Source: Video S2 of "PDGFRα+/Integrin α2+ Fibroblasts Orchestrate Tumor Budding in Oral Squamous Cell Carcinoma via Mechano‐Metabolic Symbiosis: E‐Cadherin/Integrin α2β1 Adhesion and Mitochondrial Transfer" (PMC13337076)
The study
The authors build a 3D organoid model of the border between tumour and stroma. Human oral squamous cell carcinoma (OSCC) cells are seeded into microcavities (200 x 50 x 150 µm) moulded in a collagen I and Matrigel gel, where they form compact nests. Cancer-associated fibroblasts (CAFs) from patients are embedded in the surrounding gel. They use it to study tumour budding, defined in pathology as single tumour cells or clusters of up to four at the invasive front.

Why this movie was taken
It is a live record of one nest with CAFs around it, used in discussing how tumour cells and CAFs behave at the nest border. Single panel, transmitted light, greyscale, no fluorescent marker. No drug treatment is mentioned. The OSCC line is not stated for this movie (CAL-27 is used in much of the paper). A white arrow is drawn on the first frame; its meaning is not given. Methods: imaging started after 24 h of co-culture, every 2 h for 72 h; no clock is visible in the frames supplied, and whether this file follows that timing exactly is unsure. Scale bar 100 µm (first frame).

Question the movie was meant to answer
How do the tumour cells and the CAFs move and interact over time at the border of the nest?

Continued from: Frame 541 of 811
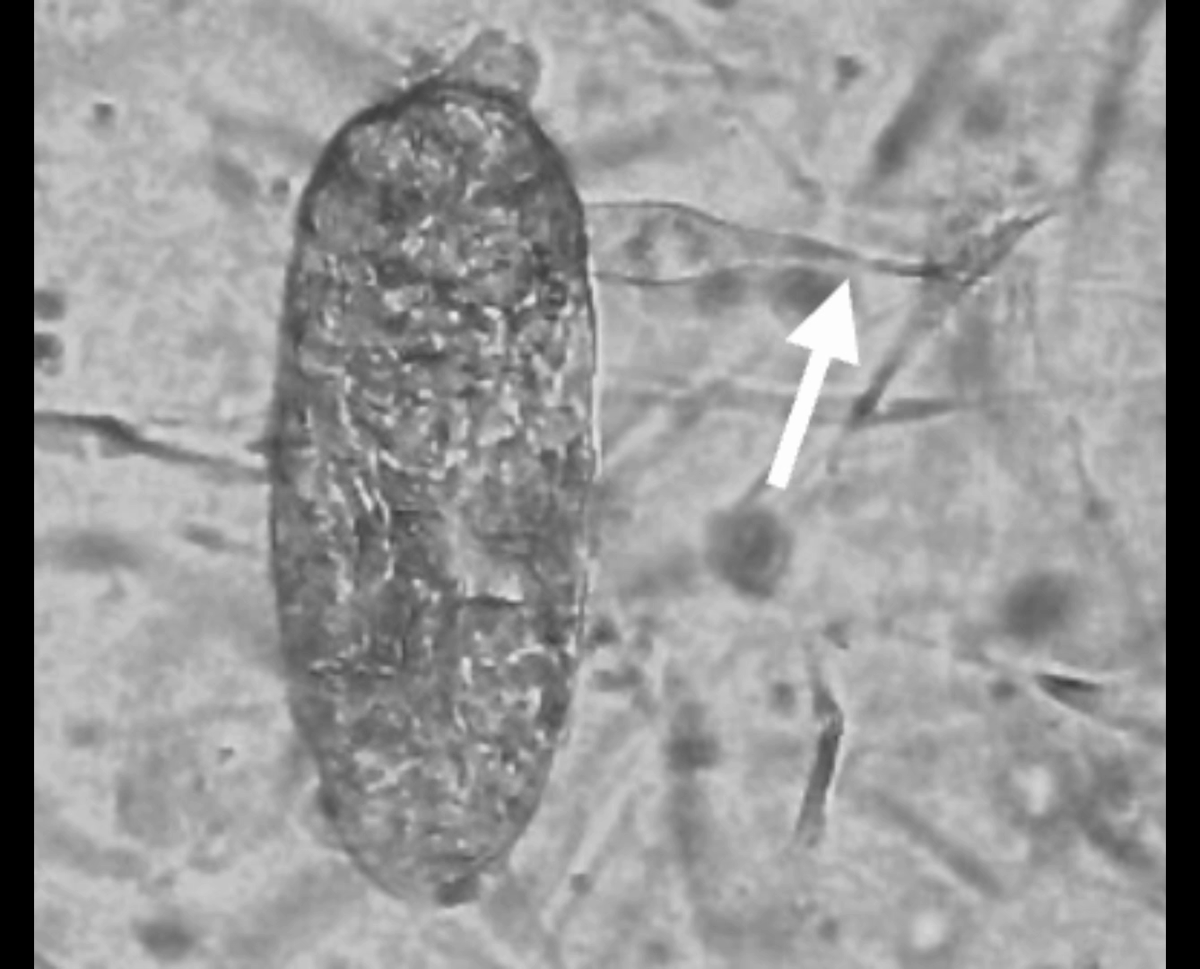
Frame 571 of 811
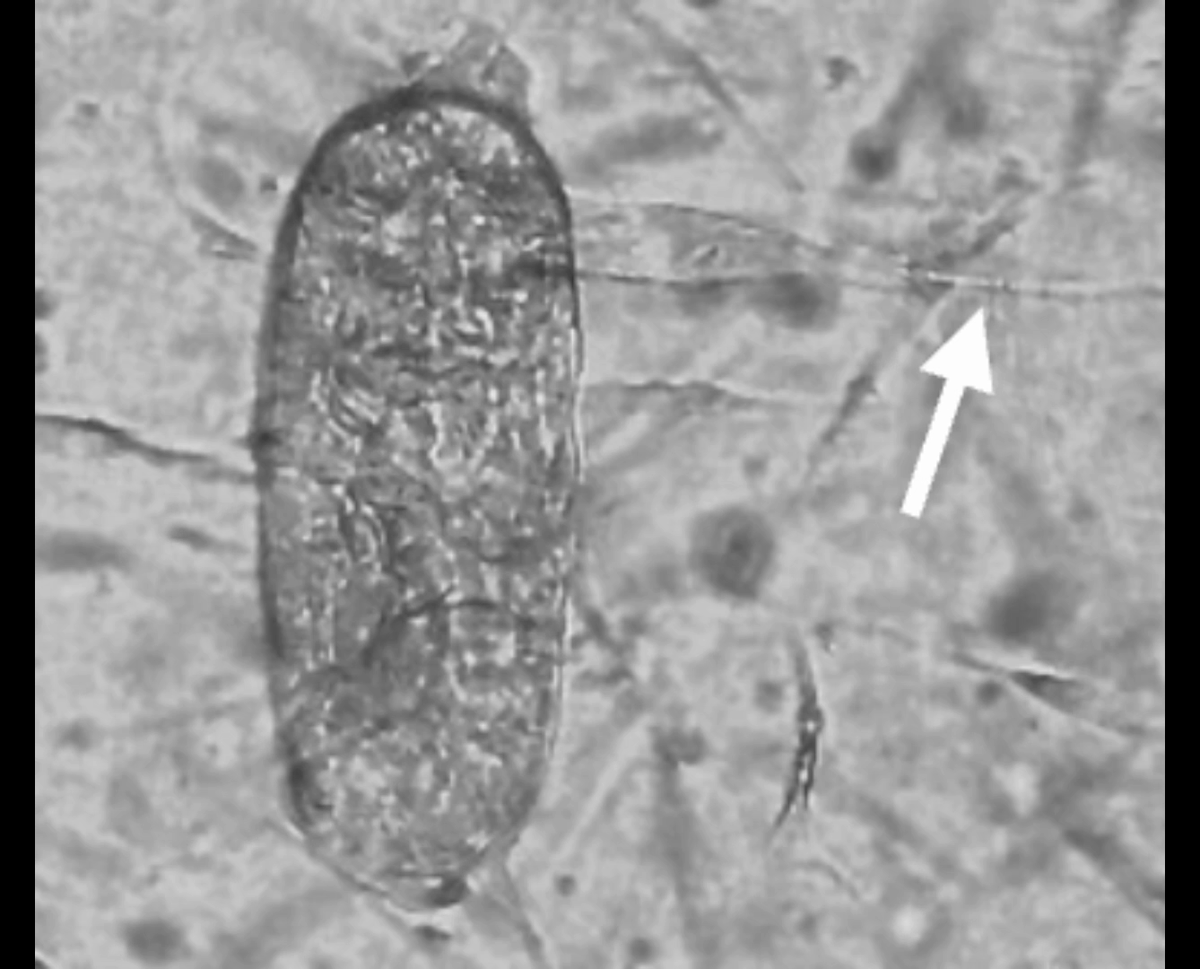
The spindle at the arrowed shoulder is extending farther into the stroma while keeping a broad base, close to 20 µm wide, on the nest. After allowing for drift, its granular, possibly nuclear region lies roughly 10 µm farther from the nest, so the cell body itself is moving outward. Its outer end, which had tapered to the branched CAF, now joins a straight, thin line that runs past that cell to the edge of view, and the arrow moved outward by nearly 40 µm. That line was already faintly visible ahead of the tip at the earlier time point, along nearly the same course as a CAF process in the first frames. It may therefore be a fibre or a path left by CAFs that the front follows, and not only a new protrusion.

The spindle's lower edge also continues about 10 to 15 µm inside the nest's outline, so its rear may be rooted among the tumour cells, or may lie over or under them. Its origin is still unproven and no bud has separated.

The branched CAF's arms are fainter or shorter, so a passage along it rather than active pulling is possible. Below, a thin process now meets the same flank more distinctly. The nest otherwise stays smooth, its end lobe still attached, so any escape remains local; the new arc inside it may be only a refocused cell boundary.

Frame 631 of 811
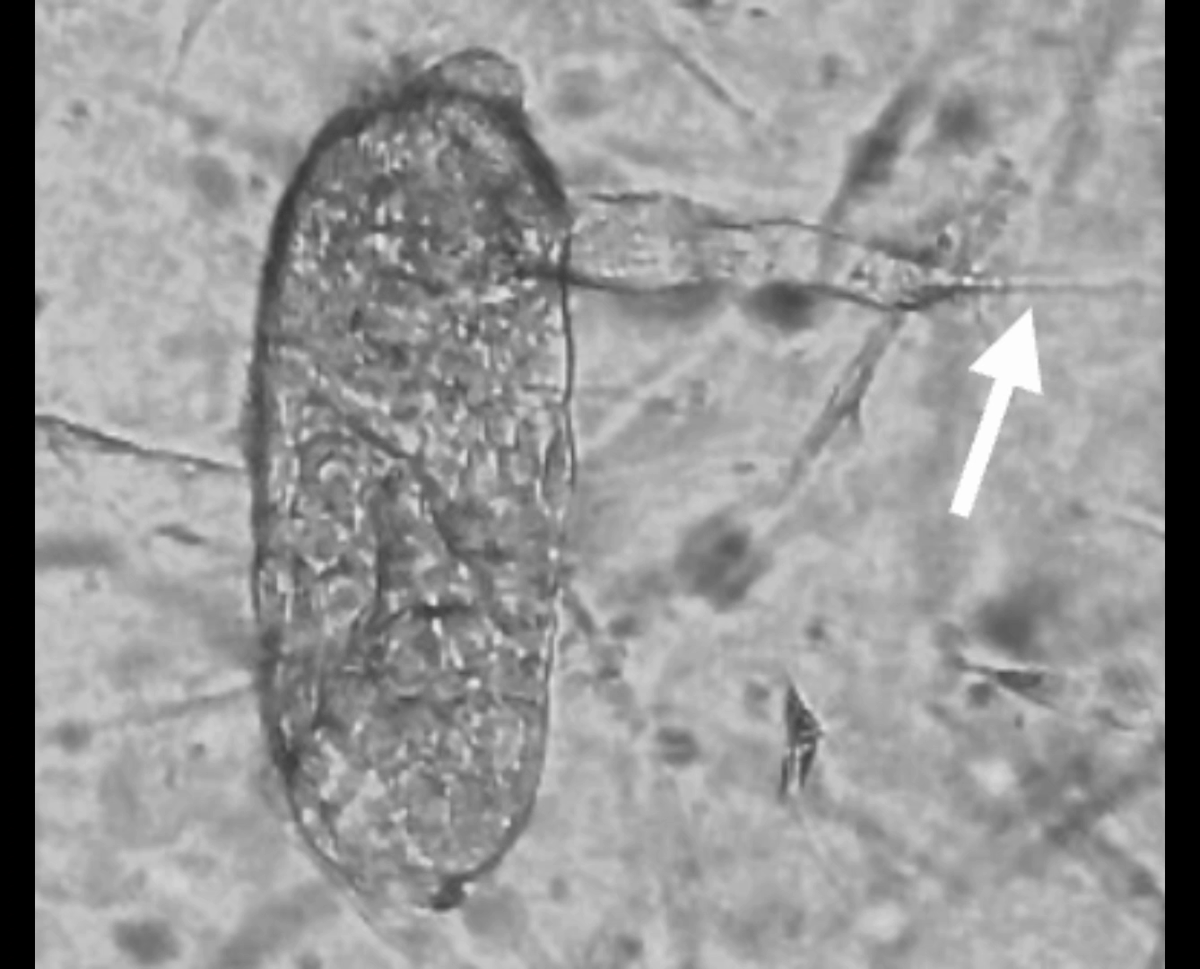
The outgrowth at the arrowed shoulder is filling out into a thick strand. At the first new time point its broad part became a nearly parallel-sided column. By the next, granular contents reached the branched CAF, bringing the thick part roughly 20 µm farther out, while its base stayed about 20 µm wide on the nest. Cytoplasm or cell bodies following the leading process would explain this, perhaps along matrix already opened or aligned. A step in its outline hints at more than one cell, and the earlier nucleus-like region is no longer distinct. Collective tumour invasion is now more plausible, but a nest edge still crosses the base, so a spread CAF is not excluded.

Neighbouring CAFs changed too: one lengthened toward the strand, and the branched CAF's lower arm darkened and grew a short spur, countering my impression that its arms were withdrawing, though focus contributes. The thin contact below faded. The rounded end's attached lobe became a smoother dome while the flanks held, so outgrowth stays local and no bud has separated.

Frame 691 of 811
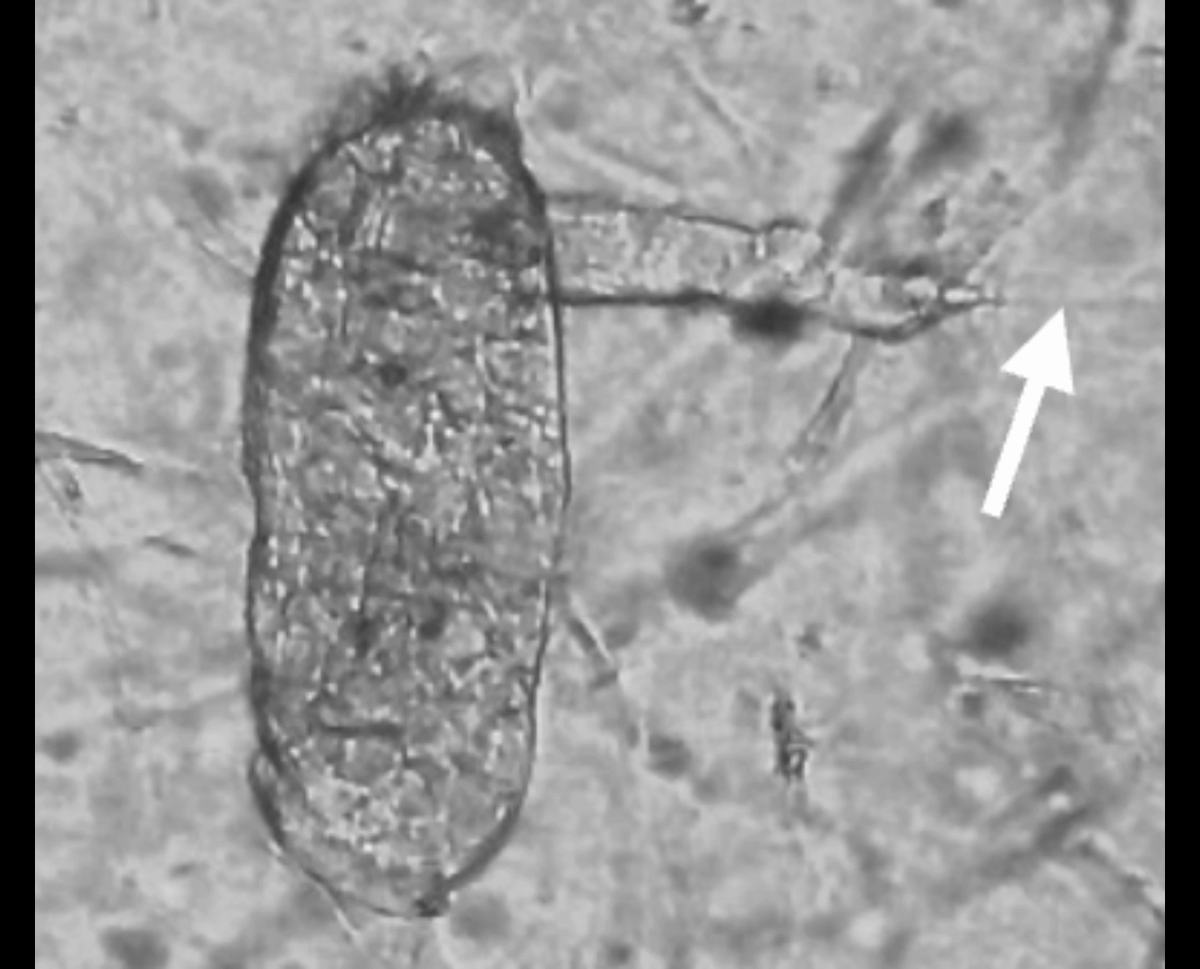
The outgrowth at the arrowed shoulder is still advancing, but its body now moves more than its tip. Allowing for drift, its thick outer end lies only a few micrometres farther out, while granular contents fill the part beyond the branched CAF's crossing. The thin line ahead of it fades but can still be traced, so it has not simply been pulled in. At the second new time point a rounded contour and step divide the column into an inner and an outer segment. This fits at least two cells in file, which would favour collective invasion. However, the step lies within about 10 µm of where a neighbouring spindle CAF's arm meets the strand's edge, so that CAF could press on the strand or cross it and make the step. The base stays broad and attached, so no bud has separated.

Elsewhere the nest holds. The dome at its rounded end has gone, leaving a bristly fringe of possible fine protrusions, and a slim lobe lies against a far corner. The opposite CAF strand reached the flank, then lost its dark inner part, so that long contact has probably retracted, without any outgrowth having formed there. The branched CAF's lower arm lost its spur but persists, while the spindle beyond the flank lengthened, then compacted.

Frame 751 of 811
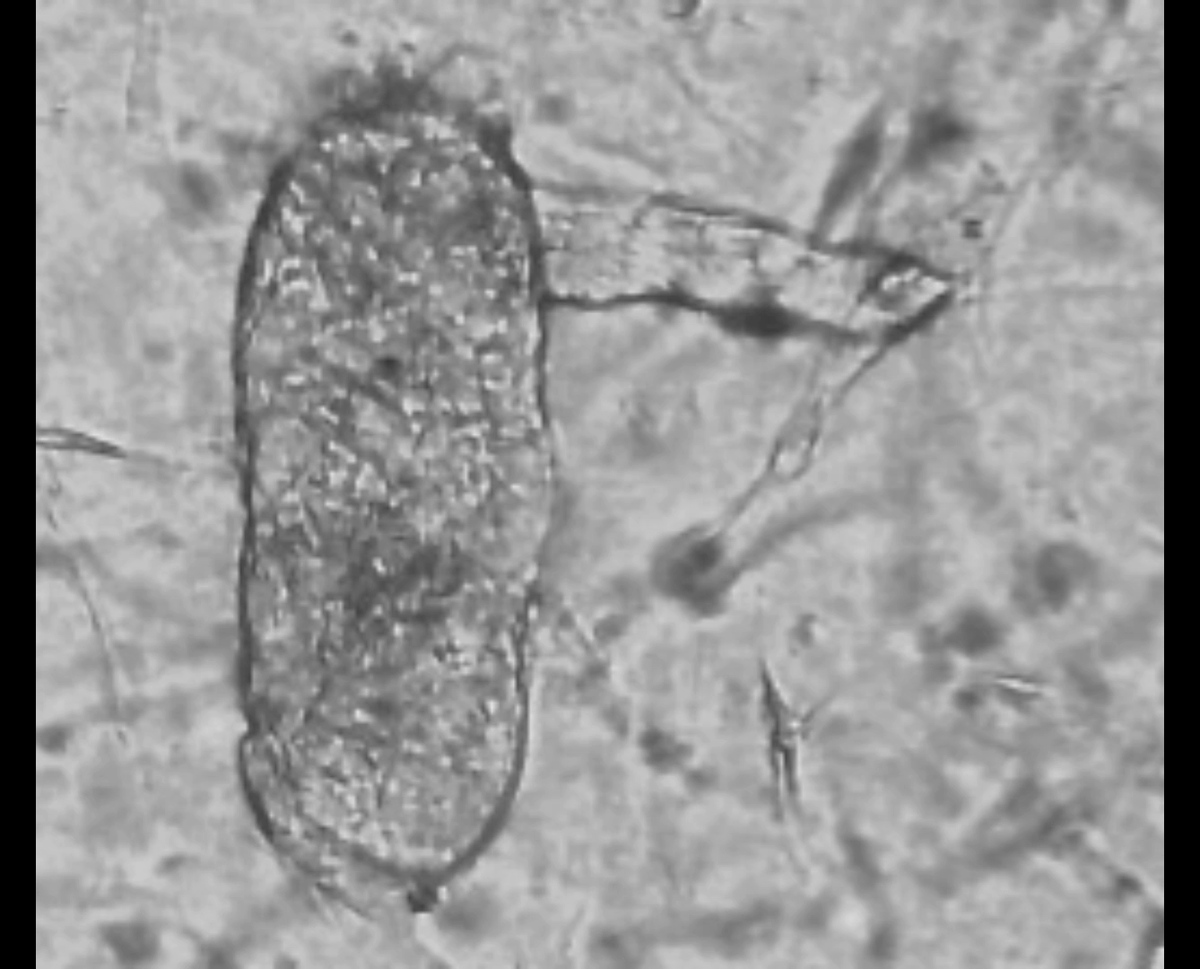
The outgrowth at the arrowed shoulder has stopped advancing and is thickening at its front. Allowing for drift, its pointed tip drew back by roughly 8 µm. The end first became blunt, holding an oval, clearly outlined body (a nucleus or a whole cell), then sharpened into a short wedge. The retreat probably reflects a leading protrusion losing its grip while cell contents caught up behind it. The step that suggested two cells in file has smoothed out, which weakens that evidence, although the outlined body could be a distinct front cell. The base stays broad and attached, so this is still a strand, not a bud.

The branched CAF's lower arm is now slim, with a lens-shaped swelling along it, and appears to run into the strand's tip. A second spindle CAF ends at the strand's upper edge. Both could guide or anchor the front, though overlap in depth remains possible.

The lobe at the nest's far corner has broadened below a notch, and the arrowed flank has become slightly wavy. The spindle CAF beyond it lengthened again, so CAF shape changes remain reversible.

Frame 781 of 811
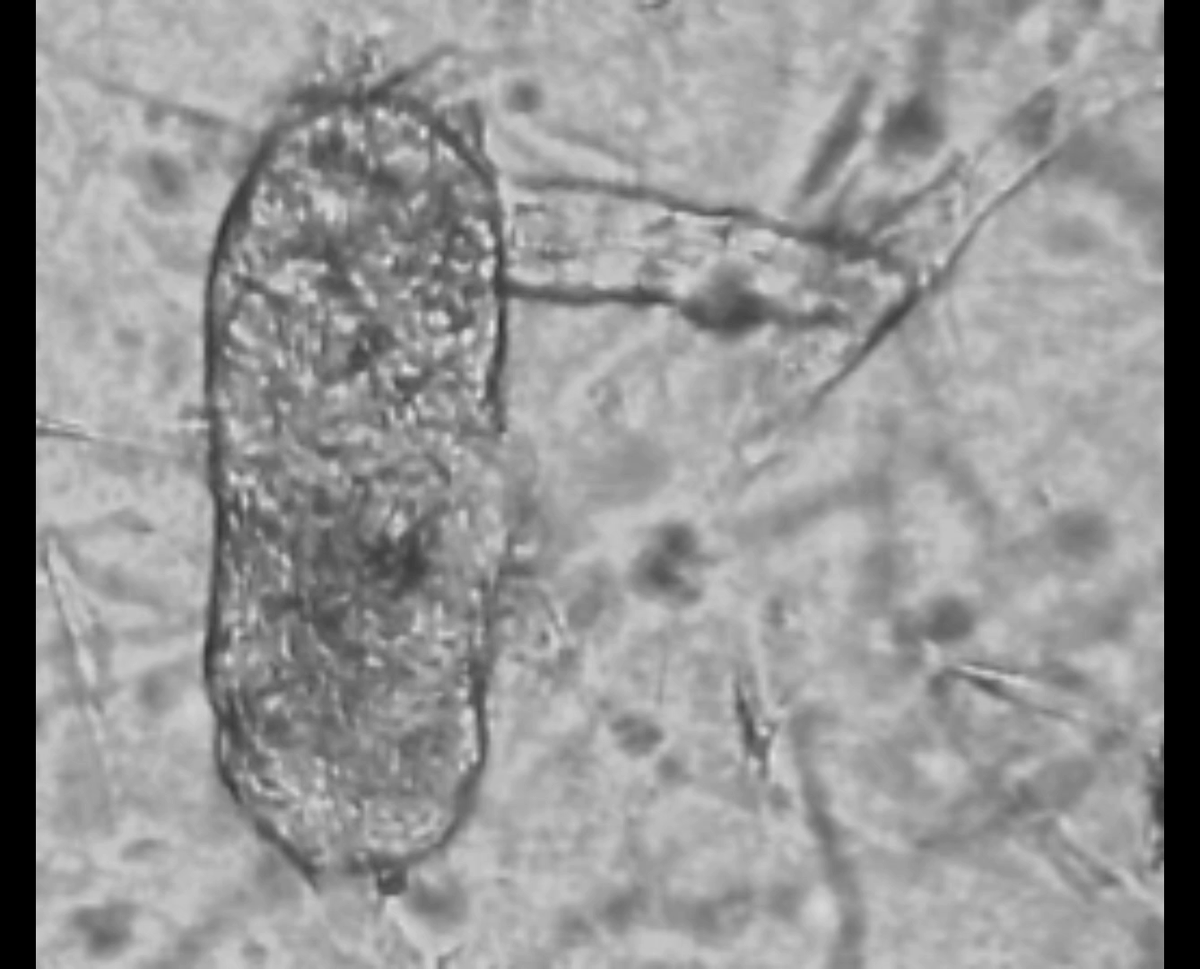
The outgrowth at the arrowed shoulder has stopped at a crossing cell. Allowing for drift, the thick strand still ends near where its tip was, but a sharp, unbroken edge now passes across that tip, from the branched CAF's lower arm on one side to a pale arm that runs out at an angle to the edge of view on the other. Because the two arms form one line, a CAF stretched past the strand's tip is the simpler reading: one limb of this line already reached the tip before, and a fainter pale path lay along the other. A front cell turning along CAF-aligned collagen would look similar, and the outlined body that filled the tip is no longer there, so it could have moved into this arm; a single jump cannot decide. A CAF lying across the front could guide it, hold it or block it.

That lower arm has lost its lens-shaped swelling and no longer visibly reaches the dark body at its end, so it was probably remodelled. The strand's base is still broad and attached: no bud has separated.

Below the strand, the nest's mid-flank edge has become blurred, with a small projection, either local loosening or defocus. The notch at the far corner has shallowed, again a reversible change.

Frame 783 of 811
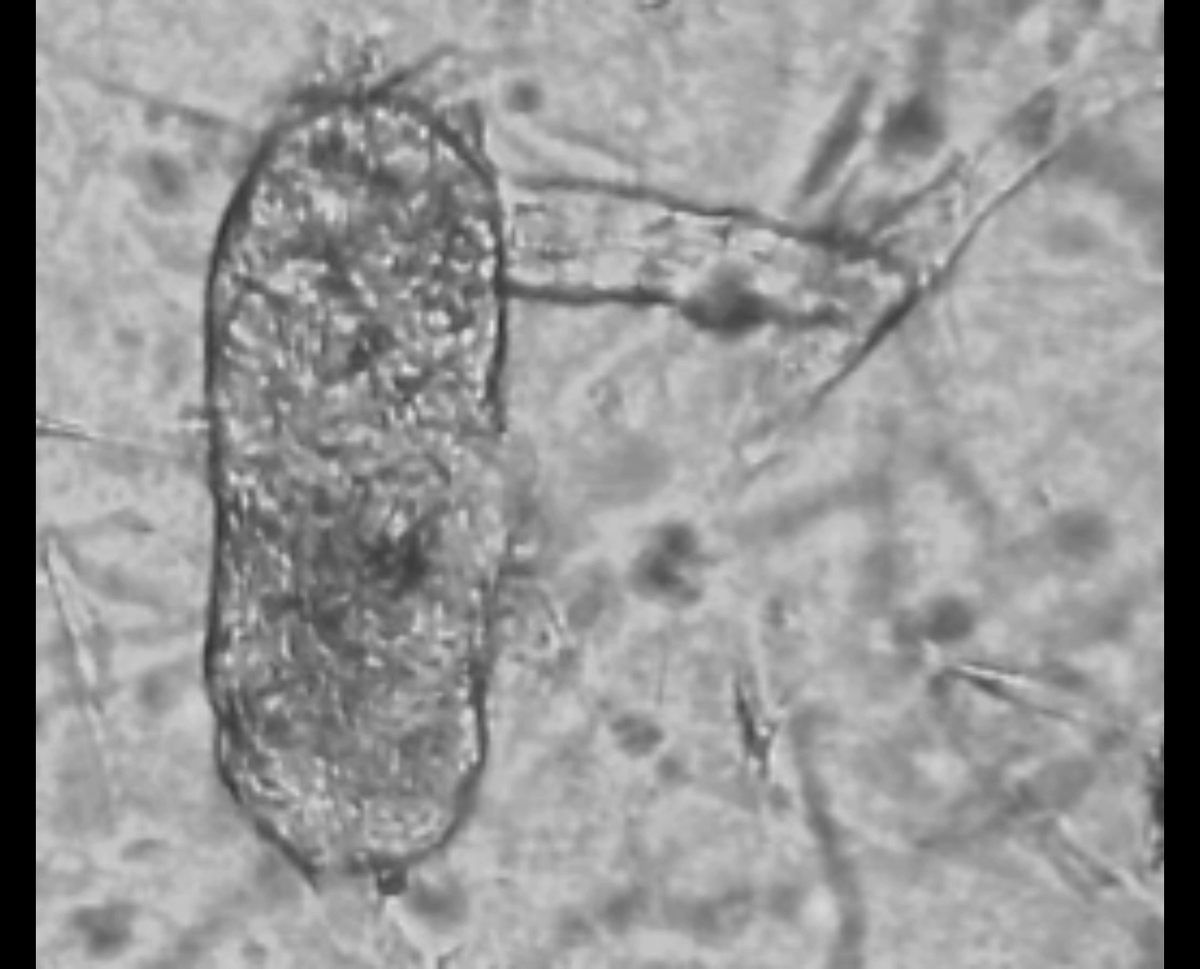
Neither the carcinoma nest, the strand at its shoulder nor the surrounding CAFs changed visibly over this interval. The granules inside the nest, the blurred mid-flank edge with its small projection, and the angled arm beyond the strand are all identical, so this is almost certainly the same exposure still held on screen.

The stillness therefore cannot show that the strand has stalled, that its base is firmly anchored, or that the mid-flank is stable. It also leaves open whether the angled arm belongs to a front cell turning along CAF-aligned matrix or to a separate CAF stretching past the tip. A further true time point would help: an arm that thickens with granular contents drawn from the strand would favour a turning front, whereas one that slides or retracts independently would favour a CAF. For now the strand remains attached to the nest and no bud has separated.

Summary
The carcinoma cells behave as a cohesive nest, probably held by cell-cell adhesion and edge tension, while the CAFs repeatedly extend and retract processes in the gel. Each image is held for 30 frames, giving 27 time points; at the stated 2 h interval they would span about 52 h, but this timing is unconfirmed. By frame 121 one CAF spindle had moved up to the nest's shoulder. From there to about frame 480 the nest bulged, formed a waist (331) and smoothed again (391), always reversibly, while the apparent contact lasted. A second CAF process touched the same shoulder around 301 to 361.

A faint pale outline lay beside that contact by 391. It was a wedge about 10 µm wide at 481 and a broad spindle about 18 µm wide at 541, partly because focus shifted. Its nucleus-like region moved outward about 10 µm by 571. The strand was granular by 631 and reached about 100 µm, with a base of 20 to 28 µm. Its tip drew back by 751, and a CAF or a turning front cell lay across it at 781. No bud separated visibly.

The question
The movie answers this partly. CAFs move individually, reaching, retracting and reversing polarity rather than converging on the nest; one spindle probably travelled roughly 90 µm along the nest flank (331 to 511) without staying. Tumour cells mainly rearrange their shared edge. The best evidence for interaction is spatial: the strand arose where a CAF had been in contact since 121, and ran toward and past a branched CAF along a fine line already faintly visible ahead of it. The arrow follows the arriving spindle and then the outgoing front, and the paper's other movie shows the same order: a CAF reaches a nest, then a strand extends outward from that spot. This fits collective invasion along a CAF-prepared route, as reported in co-cultures where fibroblasts lead and carcinoma cells follow [PMC4782997, PMC7140612]. Against a simple rule, a CAF strand touched the opposite flank for a comparable time (about 331 to 661) and no outgrowth formed there, so contact alone is not enough. The shoulder shifted only a few micrometres, both inward and outward, so pulling is neither shown nor excluded. Without a marker, the strand could still be the CAF itself, spread and turned outward, or a mixed strand. Single-plane overlap leaves contacts uncertain. Tumour budding as defined in pathology is not seen.

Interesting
First, a sharp nest edge still crosses the strand's base to frame 783, while the strand's lower edge continues 10 to 15 µm inside the nest outline (571 to 631). The strand could be rooted in the nest, or be a CAF lying over or under it. Confidence that both edges are there is high; in any explanation, low. Lineage labels with laminin or collagen IV and E-cadherin staining in z-stacks would decide.

Second, the nest stays about 195 to 210 µm long and 80 µm wide from frame 1 to 783. Proliferation may be low, balanced by death, or resisted by the gel; growth in depth would be missed. Confidence is moderate for the outline, low for the cause. Nuclear counts in 3D, EdU and caspase reporters would test it.

Third, the waist at 331 had vanished within two time points (391), suggesting tension-driven recovery of shape. Confidence is moderate, since refocusing contributes. Faster z-stack imaging with myosin inhibition, and laser cuts along the nest edge, would test it.

